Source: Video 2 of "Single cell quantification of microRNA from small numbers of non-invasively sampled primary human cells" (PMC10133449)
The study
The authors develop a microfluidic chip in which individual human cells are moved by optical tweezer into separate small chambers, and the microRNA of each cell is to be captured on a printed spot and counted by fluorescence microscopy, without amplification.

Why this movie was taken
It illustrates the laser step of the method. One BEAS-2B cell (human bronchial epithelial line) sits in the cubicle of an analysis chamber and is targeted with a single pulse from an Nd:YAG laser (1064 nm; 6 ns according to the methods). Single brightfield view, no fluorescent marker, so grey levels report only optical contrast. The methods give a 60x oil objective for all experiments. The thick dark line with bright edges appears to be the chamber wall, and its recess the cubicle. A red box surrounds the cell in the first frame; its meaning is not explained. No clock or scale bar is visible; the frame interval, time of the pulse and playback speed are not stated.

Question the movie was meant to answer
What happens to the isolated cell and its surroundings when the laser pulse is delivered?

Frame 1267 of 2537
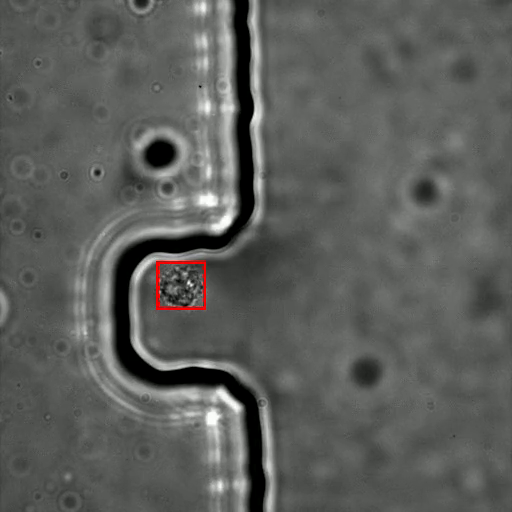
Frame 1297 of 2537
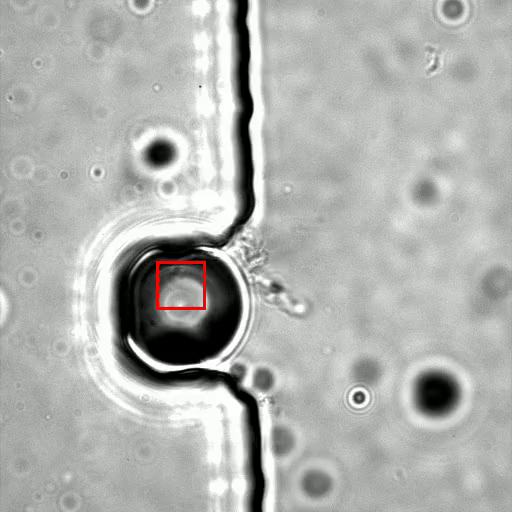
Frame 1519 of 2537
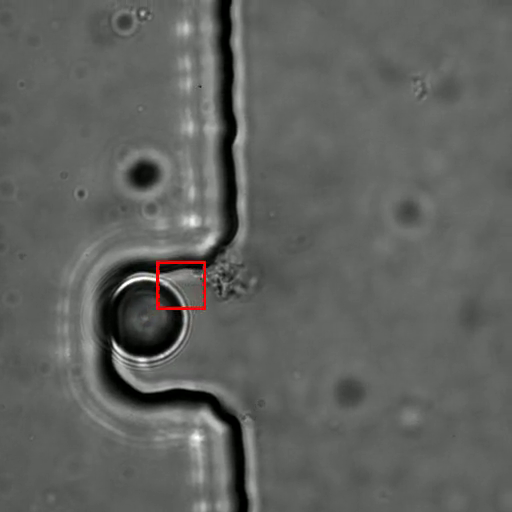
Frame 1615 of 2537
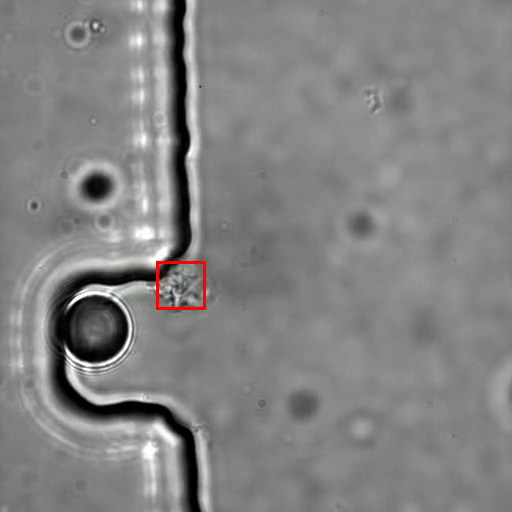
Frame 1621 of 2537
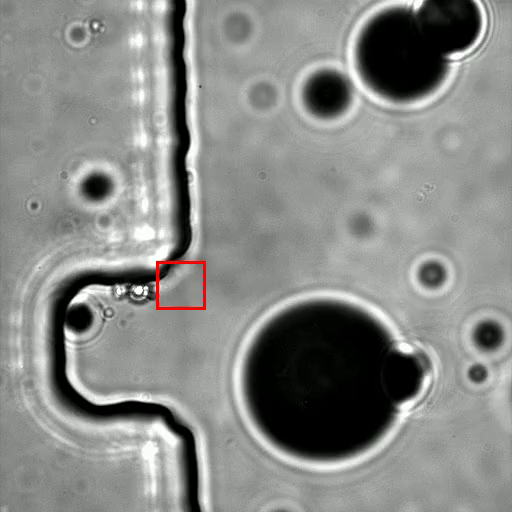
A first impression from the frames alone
Torn cell material recoils and stays as a cohesive, wall-anchored clump. Seen: after the pulse a strand extends about two cell widths from the corner. It shortens, kinks and curls, quickly at first and then hardly at all, and the clump still coheres at frame 1615. Inference: a nanosecond pulse can leave an elastic network, perhaps chromatin or cytoskeleton, that relaxes after being stretched. This matters because such a gel could trap Argonaute-microRNA complexes and lower the count from a cell that looks fully lysed. The shrinking bubble nearby, or the small bubble that vanished on the strand, could also have pulled it.

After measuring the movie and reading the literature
Strand from a laser-burst cell draws back
In one of four laser-shot cells, a strand of torn cell material drew back by about one and a half cell widths to the chamber corner and stayed there as a coherent clump until it was gone after an apparent second shot; what pulled it back, and what it is made of, were not tested.

What could not be tested comes first. The movie has no label, no force measurement and no tracer at a known depth, so elasticity and composition are inferences, from one of four cells.

The observation holds. In the third cell, the first kept frame after the pulse shows a nearly straight strand reaching from the corner of the cubicle mouth, beside a large bubble. With the wall still, the tip approaches the corner from 84 to 32 pixels, fast at first and then hardly at all. The strand also folds, so the loss of length is less than the loss of reach.

The first reader said that shortening which follows the bubble or local flow would refute elastic return. The tip retracts two to three times faster than the bubble shrinks, depending on the frames fitted, and after frame 1316 it moves mostly to the corner, not to the bubble. Specks in the fluid drift by about 10 pixels or less, in different directions. This makes flow a poor main cause.

Several results go the other way. In the first 20 frames 17 of 26 pixels also point towards the bubble, and one speck drifts that way throughout. Tip contrast halves in those frames, so movement in depth may shorten the projection. A small bubble on the strand vanishes in the same window. The first half of the retraction is thus ambiguous; the 28 pixels after 1316 are the stronger evidence. I put elastic retraction at about 65%.

Coherence is shown for the later part: texture correlation with frame 1456 is 0.88 at 1406 and 0.79 at 1616, but before 1376 it is no better than the bare corner. The stage then brings the clump into the red box, and by 1621 new bubbles are present and the clump is gone. The second pulse itself is not in the kept frames; that it was aimed at the clump is inferred. The fourth cell shows a second flash at 2341, with no clump visible, so it gives no support for residue being the reason.

The paper describes a single pulse and mentions no residue in the parts I read; its workflow drawing shows free release and Fig. 3 shows counts only. Debris that retains contents after mechanical lysis is already recognised, as are entrapped DNA and spring-like chromatin. What is left as new is one filmed retraction. MicroRNA trapping is speculation.

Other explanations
1. Collapse of the small bubble on the strand (seen 1296-1311, gone by 1316): about 15% as main cause, and a likely contributor to the first 26 px. Against: 28 px more afterwards.
2. Flow into, or pull by, the shrinking main bubble: about 10%. For: speck B drifts that way; early motion partly points to it; a thin line joins clump and bubble later. Against: after 1316 only 4.1 of 12.7 and 3.2 of 16.1 px point to it; specks A and C do not follow.
3. Residual eddy, or rotation out of focus shortening the projection: about 10%. For: tip contrast halves early. Against: contrast then recovers while the tip still nears the corner.
4. Stage drift or splice: excluded for 1296-1456.

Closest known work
Nearest opened: PMC5766267 (passages), bubble lysis of single cells, which states that in mechanical lysis proteins can be captured in cell debris. Left as new: only a filmed retraction of one remnant, n = 1. PMC5809021 (passages): single-cell genomic DNA stays entrapped in micropillars after chemical lysis; no recoil in the passages read. PMC8933507 (passages): nuclei expand and recontract, chromatin as a spring; no laser. PMC13401346 (passages): same chip type and bubble lysis; residue not discussed in passages read. PMC3954578 (stretching chromosomal DNA from single cells) could not be opened; it may be closer. Laser-lysis papers by Rau and colleagues were not found. The search is therefore incomplete.

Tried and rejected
Minimal-path contour length after 1346 (shortcuts through the clump). Textured area (about 3500 px after 1306; threshold too loose). Double exponential (rms 1.8 to 1.5 px; no two-process claim). Cell diameter by texture threshold (50 px, overestimates the roughly 37 px judged by eye). Wall-dust tracking (jumped at 1326-1346). Speck F before 1346. My first version said tip brightness argued against depth motion; it halves early, so that statement is withdrawn for the first 20 frames.

